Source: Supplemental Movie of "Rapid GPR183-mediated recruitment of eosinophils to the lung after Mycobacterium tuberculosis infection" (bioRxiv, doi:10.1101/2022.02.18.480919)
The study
The authors examine granulocytes, mainly eosinophils and neutrophils, in the lungs and blood of mice and rhesus macaques after Mtb infection, and test which receptors and signals affect where eosinophils go.

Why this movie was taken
To watch eosinophils in living infected lung tissue. It shows an ex vivo lung slice from an eosinophil reporter mouse (Epx-Cre x ROSA26-LSL-tdTomato), 13 days after infection with CFP-expressing Mtb H37Rv. Lungs were inflated with agarose, cut into 300 µm sections, stained with anti-laminin, rested for 12 h and filmed by confocal microscopy at 37 °C and 5% CO2. Pink: eosinophils. Blue/cyan: Mtb bacilli. Yellow: laminin, outlining lung structure. Macrophages and other host cells have no marker of their own. Single panel, 177 frames. The methods give Z stacks of 10-50 µm and time-lapses of 1-4 h; the frame interval is not stated and the small printed clock is not reliably legible. Scale bar 20 µm.

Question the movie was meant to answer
What do eosinophils do over time in infected lung tissue, and how do their positions, shapes and movements relate to the bacterial signal, if at all?

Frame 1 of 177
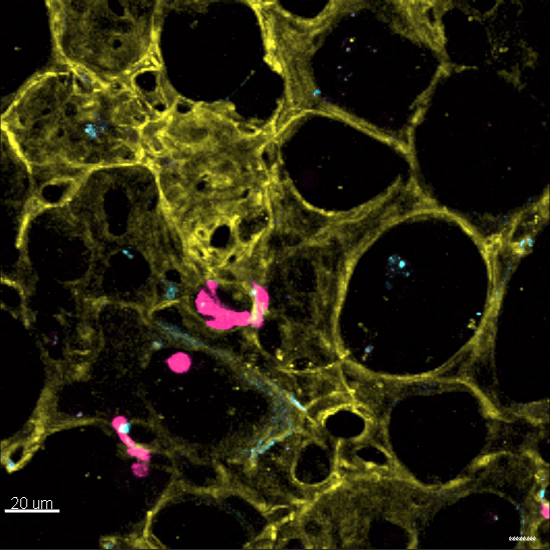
Mouse lung parenchyma 13 days into Mtb infection is the setting: laminin in the basement membranes outlines alveoli roughly 40-60 µm wide, the thin septa between them and small round profiles that are probably vessels. In life, eosinophils leave the blood, cross these membranes and crawl by actin-driven shape change, steered by chemoattractants and adhesion. A slice has no blood flow, so the movie can test only how eosinophils already in the tissue move, and whether they seek, hold or ignore bacteria.

Eosinophils are few and already differ in shape. One is round and about 9 µm across, lying in an airspace, as a resting or unattached cell would. Another, or a short chain of cells, stretches about 27 µm with a compact Mtb signal against its upper end. The largest group curves around an unlabelled space beside dense, laminin-rich tissue; at about 27 µm across it is probably several eosinophils pressed together, perhaps around a small vessel or an unmarked cell. A tiny CFP-bright spot lies within the outline of this group.

Most punctate Mtb signal lies away from eosinophils, including a cell-sized cluster in a large alveolus that may sit inside an unlabelled macrophage. The diffuse streaks along one septum could be matrix autofluorescence rather than bacilli. Overlap in one image cannot show uptake, and motility is still unknown.

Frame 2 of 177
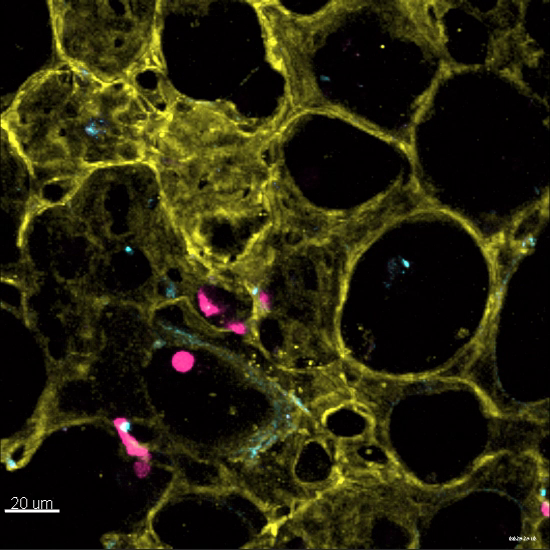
The large eosinophil group resolves into at least three separate bodies, which supports several cells over one giant crescent. Two lie on the inner side of a laminin-bounded space, probably a small airspace or vessel, and one lies just across the laminin wall, so a basement membrane divides the group. This refines the earlier picture of cells pressed around a space.

Eosinophils can contract and pull apart quickly, but I would not call this dispersal: laminin gaps and bacterial puncta in several other places changed at the same time, so the optical plane probably shifted and cut off the parts that had joined the cells.

The other eosinophils held their places. The round one stayed round and moved only about 1 µm, consistent with a cell lacking traction. The elongated one kept its shape and the Mtb signal at its upper end. The Mtb spot beside the laminin wall also stayed while the eosinophil signal around it shrank, so that spot need not be inside an eosinophil.

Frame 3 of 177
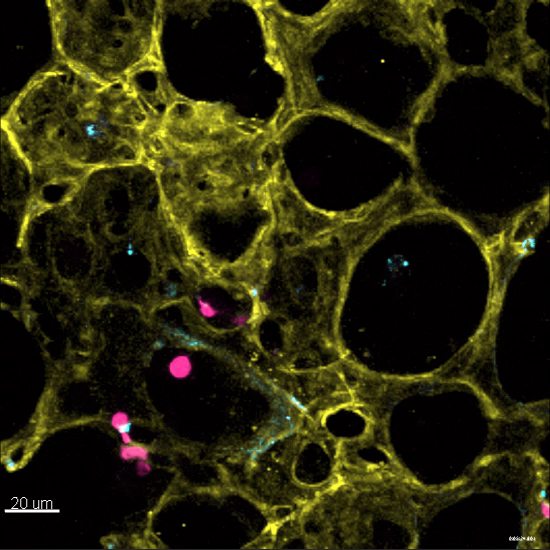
The elongated eosinophil group now looks beaded: a round head about 6 µm across, a narrow neck about 2 µm wide, a broader body and a dim round end. This favours the earlier alternative of a short chain of cells, though one eosinophil squeezing along or through the septum could also pinch like this. The Mtb signal held its place beside the neck while the eosinophil outline around it changed, so the bacteria look like a stationary contact and show no sign of being carried.

The round eosinophil shifted another 2 µm or so, away from the septum, without a protrusion or tail. Passive drift of an unattached cell explains that better than crawling.

In the laminin-bounded space, one eosinophil narrowed and another dimmed, and the one across the wall almost vanished. Nearby laminin gaps changed too, so the depth probably shifted again, and this is not evidence of departure. Depth change could also exaggerate the beading. The alveolar Mtb cluster now looks ring-like, fitting bacteria inside an unlabelled cell.

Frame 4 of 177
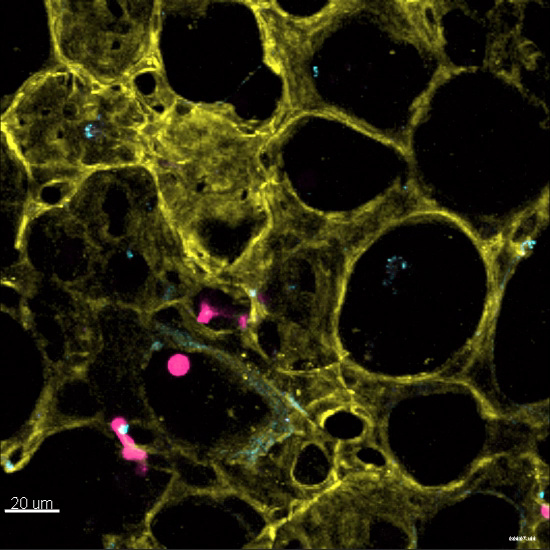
The elongated eosinophil's narrow neck has filled out to about 4 µm wide, joining the head and body into one rod with a short side projection lower down. This weakens my earlier preference for a chain of cells: one eosinophil shifting cytoplasm through a constriction, probably by actomyosin contraction, now fits at least as well. A change of depth could also reveal a thicker part of the neck. The cell as a whole has not advanced, and the Mtb signal stays at the junction of head and neck, now flanked by eosinophil cytoplasm. That is close, persistent contact, but not proof of uptake.

In the laminin-bounded space, the left eosinophil changed from a smooth bean to an angular body with a blunt projection, which suggests active reshaping in place. Its neighbour brightened again at the opposite wall, and faint signal spans the gap, so the earlier dimming was not departure.

The round eosinophil stayed round and moved about 1 µm back toward the septum, again consistent with passive drift.

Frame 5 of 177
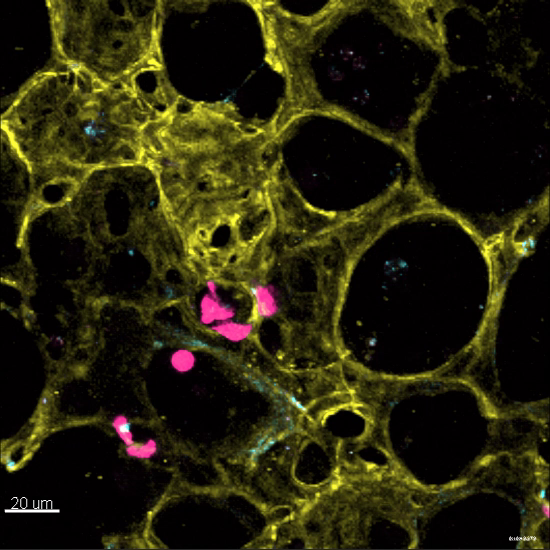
The eosinophils around the laminin-bounded space are still there: at least two bodies line its inner wall, one moulded into a 13 µm crescent, and another sits just across the laminin. The dense laminin above changed from one large gap to several small ones, so a depth shift probably brought these cells back into view. Their persistence suggests they are retained, and the earlier fading was not departure. The left cell has a slender 5 µm upward projection, which could be active probing or a newly sectioned part. The Mtb spot stays on the wall, touching the outer eosinophil's edge.

The elongated eosinophil's head still holds its Mtb contact, while the lower body now hooks sideways around an unlabelled space. A thin junction separates the two, so one bending cell or two touching cells both remain possible.

The round eosinophil drifted about 2 µm toward the septum, still without polarity. Faint clusters in an upper alveolus carry both eosinophil-channel and CFP signal, so they are probably autofluorescent macrophages, not new eosinophils or bacteria.

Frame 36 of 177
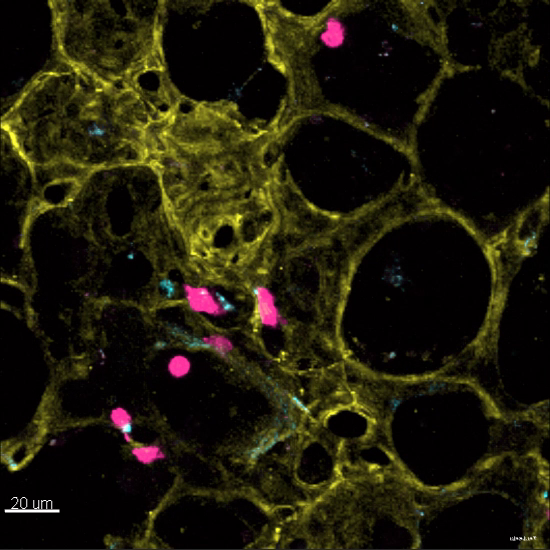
Eosinophils cross alveolar septa in this tissue, while neighbours stay in place. One about 9 µm across appeared over an upper septum at frame 13, lay stretched along an alveolar wall in frames 16-23, then passed over the septum in frames 24-28 into the upper alveolus, where it now lies lobed. If this is one cell, it moved up to about 20 µm between frames, or some 8 µm/min by the printed clock (2.7 min per frame). Amoeboid crawling explains that far better than drift, and no strong Mtb signal marks its path.

The laminin matches frame 5, so depth explains little here. In the laminin-bounded space, one eosinophil has stayed on the left wall throughout, with a CFP-bright spot inside its outline that shifts as the cell does; that is consistent with attached or ingested bacteria. A separate streak of CFP signal beside it has brightened in about 85 min, too fast for Mtb division, so bacteria or their host cell probably moved. Another eosinophil has gone from the inner wall and one now lies just outside it, possibly the same cell, but no crossing is resolved.

The elongated group has resolved into two cells that separate and briefly rejoin, with the Mtb spot fixed beside the upper one. The round eosinophil jitters about 3 µm per frame yet has made almost no net progress.

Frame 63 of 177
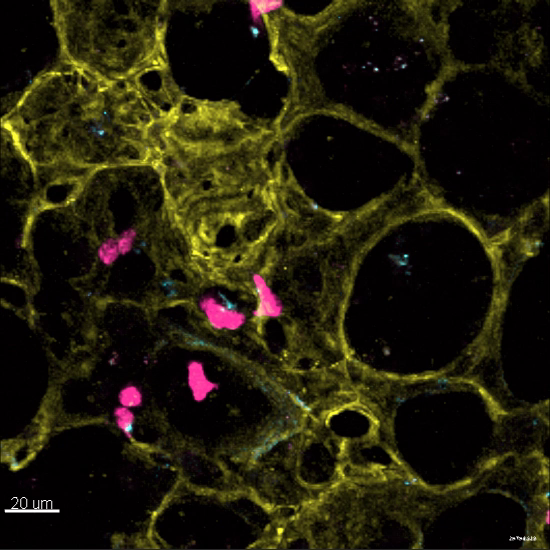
Eosinophils are redistributing between airspaces, and one now leaves CFP signal where it rested. The upper-alveolus cell crossed the septum in frames 36-38 and settled on the far wall for about an hour. A CFP-bright spot, absent there before, appeared at its free surface from about frame 45 and stayed on the wall when the cell moved up the septum at frames 59-63. The eosinophil may have brought and left bacteria or debris, or an unlabelled infected cell may have arrived; the movie cannot separate these.

The eosinophil below the Mtb-associated cell moved up past the bacteria in frames 49-57, overlapping it, and probably emerged as the round cell now touching it from above. The Mtb spot did not move, but the overlap means I cannot be sure which of the two kept the contact. The formerly round eosinophil faded and returned in the same place as an angular cell, so it probably polarised, and its "unattached" state was temporary.

A bilobed eosinophil in the left airspace probably crawled in from the left edge since frame 44. In the bounded space, one eosinophil cups the stationary CFP streak and still holds its own small spot.

The laminin pattern repeats about every 4.4 frames, or 12 min, so the focal depth oscillates and fading between neighbouring frames is not departure.

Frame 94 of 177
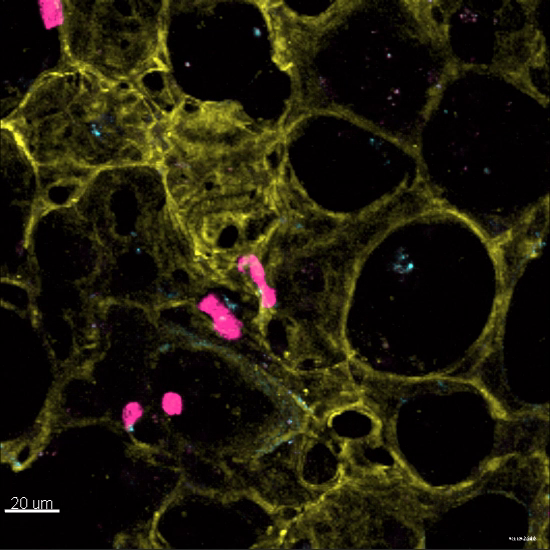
Eosinophils keep crossing between airspaces, and one stays tied to a CFP spot by a long process while its body roams. An eosinophil near the upper wall spot draws out a thread up to about 30 µm long, pointing back to that spot in frames 80-81; by frame 85 the body is in the next alveolus and the thread spans the septum to reach the spot, as it does again in frame 89. This looks like an adhesive rear that fails to release, probably stretched as the front crawls on. The spot itself stays put.

In the central alveolus the angular cell lengthened, trailed a process and left through the lower septum in frames 82-87. The round partner moved in and is the compact cell now there, so the two exchanged places and the angular cell did not simply round up. The left-airspace cell crossed the upper-left septa in frames 83-91 and is probably the one now at that edge.

The Mtb-associated eosinophil keeps its contact, extended a short process in frames 68-70, and has become rounder with dark pits, perhaps vacuoles. The cell at the laminin wall is now a waisted rod about 22 µm long, while its Mtb spot stays. The eosinophil in the bounded space lies beside the CFP streak and still holds its small spot. None has gathered at the large alveolar Mtb cluster.

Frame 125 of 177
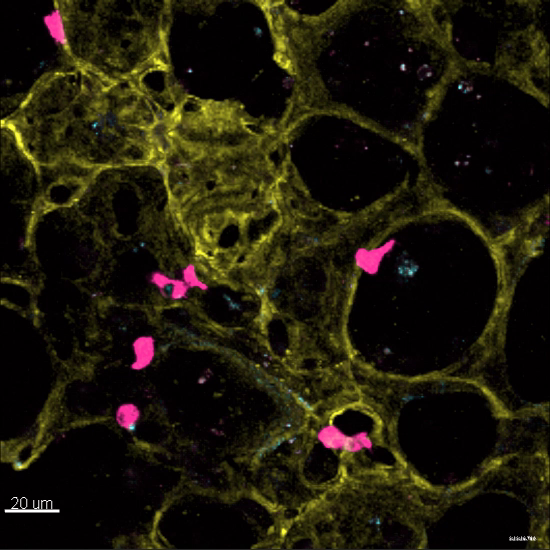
Eosinophils are moving through septa quickly, touching bacteria-bearing sites and mostly moving on. The cell in the central alveolus dropped through the lower septum in frames 97-99; one, probably the same, returned and touched the Mtb-associated eosinophil twice (frames 103 and 108-109), for no more than a few minutes each time, before circling out to the left and back as the comma-shaped cell. Meanwhile the Mtb-associated eosinophil is steadily round and pitted, so it may be adherent, activated or dying.

The rod at the laminin wall released its Mtb spot and crossed the tissue into the large alveolus in frames 103-108, and a second eosinophil followed. One ran down the wall and out past the small lumens; the other stays on the wall, 4-14 µm from the Mtb cluster, without engaging it. The eosinophil now over the two small lumens came from the lower right in frames 118-125.

The eosinophil that had occupied the bounded space since the start crept out through its upper-left side in frames 111-121. It left the CFP streak behind, but a small CFP-bright spot moved with it, which supports attachment or uptake. It is now a branched cell, perhaps touching a second, ringing a roughly 4 µm space with weak CFP signal; that could be attempted engulfment, wrapping of another cell, or a hole between two branches.

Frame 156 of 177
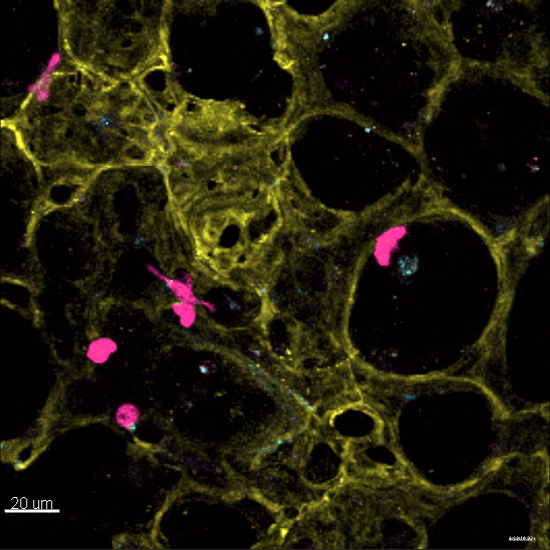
Eosinophils shuttle over the same ground more than they advance toward bacteria. In the large alveolus, the wall-attached eosinophil slides back and forth along one arc of the wall, repeatedly extending and withdrawing a process. Its distance from the Mtb cluster swings between about 4 and 14 µm with no contact, so today's near position is one point in that oscillation and not an approach. The upper-left cell likewise runs up and down its septum, and is now a rod about 20 µm long over a septal corner.

The comma-shaped cell looked little displaced but had looped through the central alveolus, close by the Mtb-associated cell at frame 128, up to the septum below the bounded space at frame 138, and out to the left by frame 151. The eosinophil over the small lumens left downward in frames 128-130, their laminin outlines intact.

The branched eosinophil no longer rings its space. It has stretched along the septum toward the bounded space and sends slender processes and a new lobe through the tissue there. A small CFP-bright spot has stayed within this cell as it changed shape, so uptake or firm attachment is plausible.

The Mtb-associated eosinophil remains round, 8.8 µm across and fixed to within about 1 µm. That strengthens the case for arrest or death, though contact with bacteria need not be the cause.

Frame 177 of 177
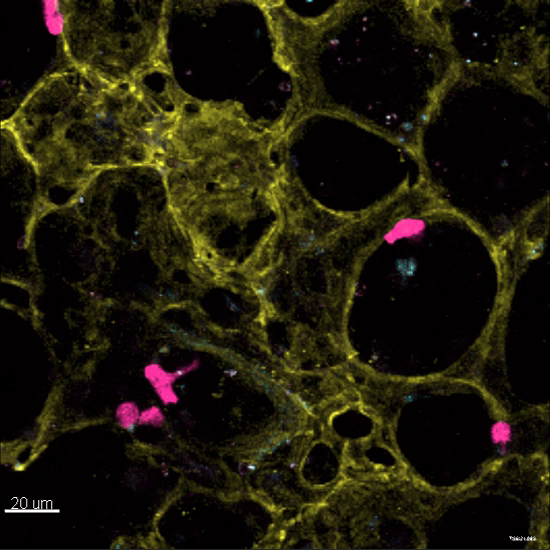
An eosinophil has crossed a septum and taken a CFP-bright spot with it. In frames 157-165 the branched cell spread along the lower side of the laminin-bounded space; from frame 166 its body was in the central alveolus, and a thin tail still trailed through the laminin at frames 168-174. It has advanced about 30 µm in under an hour. The spot was on the cell before the crossing, in the tail during it and at the base of the trailing process now, so it is attached or ingested. Whether it is live Mtb, a remnant or autofluorescent debris remains open. So eosinophils do not leave all bacterial signal where it lies.

Other cells keep crawling along walls. A new eosinophil has entered from the lower right, covering about 36 µm in 19 min (roughly 2 µm/min), and is now compact with a short tail. The upper-left cell is again high on its septum, and the large-alveolus eosinophil is still sliding along the wall, past the stationary Mtb cluster without touching it.

The round Mtb-associated eosinophil remains fixed and has dimmed slightly. The former comma-shaped cell crossed the alveolus to it and has pressed against it since about frame 174. Contact with bacteria therefore varies by cell, and the movie shows no collective homing or killing.

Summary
Lung eosinophils crawl by reshaping themselves, probably through actin protrusion and actomyosin contraction, along and repeatedly across the laminin-lined septa. The printed clock advances 2 min 42 s per frame and ends near 7 h 56 min, longer than the 1–4 h in the methods. Movers cover a few to about 10 µm/min. Laminin repeats about every 4.4 frames, or 12 min; the even clock steps suggest focus oscillating between time points, so fading between neighbouring frames is unreliable.

In frames 1–36, eosinophils occupied the laminin-bounded space, a round cell jittered in the central alveolus, and one crossed a septum into the upper alveolus. By frame 63 it had crossed back and rested by a wall where a new CFP spot appeared. In frames 80–89 an eosinophil stayed threaded to that spot while its body roamed. By frame 125 the bounded space had emptied and an eosinophil had settled on the large alveolar wall. By frame 177 a branched cell had crossed into the central alveolus.

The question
The movie answers partly. Motility is clear: frames with matched laminin (36 and 63) show cells in new places, and frame-by-frame paths show septal crossings. In allergen-challenged mouse lung, eosinophils also crawl more than in controls (PMC6513871). Their relation to Mtb varies. An eosinophil is in contact with one Mtb signal from frame 1 to 177, though two cells overlapped there in frames 49–57. The bounded-space CFP streak and the laminin-wall spot were left behind. The large-alveolus cell shuttled 4–14 µm from a cluster without engaging it. One eosinophil probably carried a small CFP-bright spot from early in the movie to the end. There is no collective homing. With one field, no uninfected slice and no macrophage marker, attraction, true uptake and killing cannot be judged.

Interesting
1. One eosinophil probably carried CFP signal. The spot lay inside the cell in the bounded space, left with it at frames 111–121, and crossed the septum with it at frames 157–177. Transport is fairly sure for the last crossing and moderately so for the whole movie; whether the spot is live Mtb, a remnant or autofluorescence is not. Test with spectral imaging, a viability-reporting Mtb strain and full 3D tracking.

2. An eosinophil rested on the upper wall while a CFP spot appeared (frames 45–58), and an eosinophil later stayed linked to it by a thread of about 30 µm (frames 80–89). It may have deposited the material, or adhered to an unlabelled infected cell. Low to moderate confidence; test with a macrophage marker and integrin blockade.

3. The Mtb-associated eosinophil went from mobile and elongated to round, pitted and fixed (from about frame 110), while the CFP signal beside it faded. Another eosinophil pressed against it at the end. Arrest is fairly sure; its cause, whether adhesion, activation or death, is not, and focus drift could contribute to the fading. Test with viability and extracellular-DNA dyes, comparing eosinophils with and without Mtb contact.

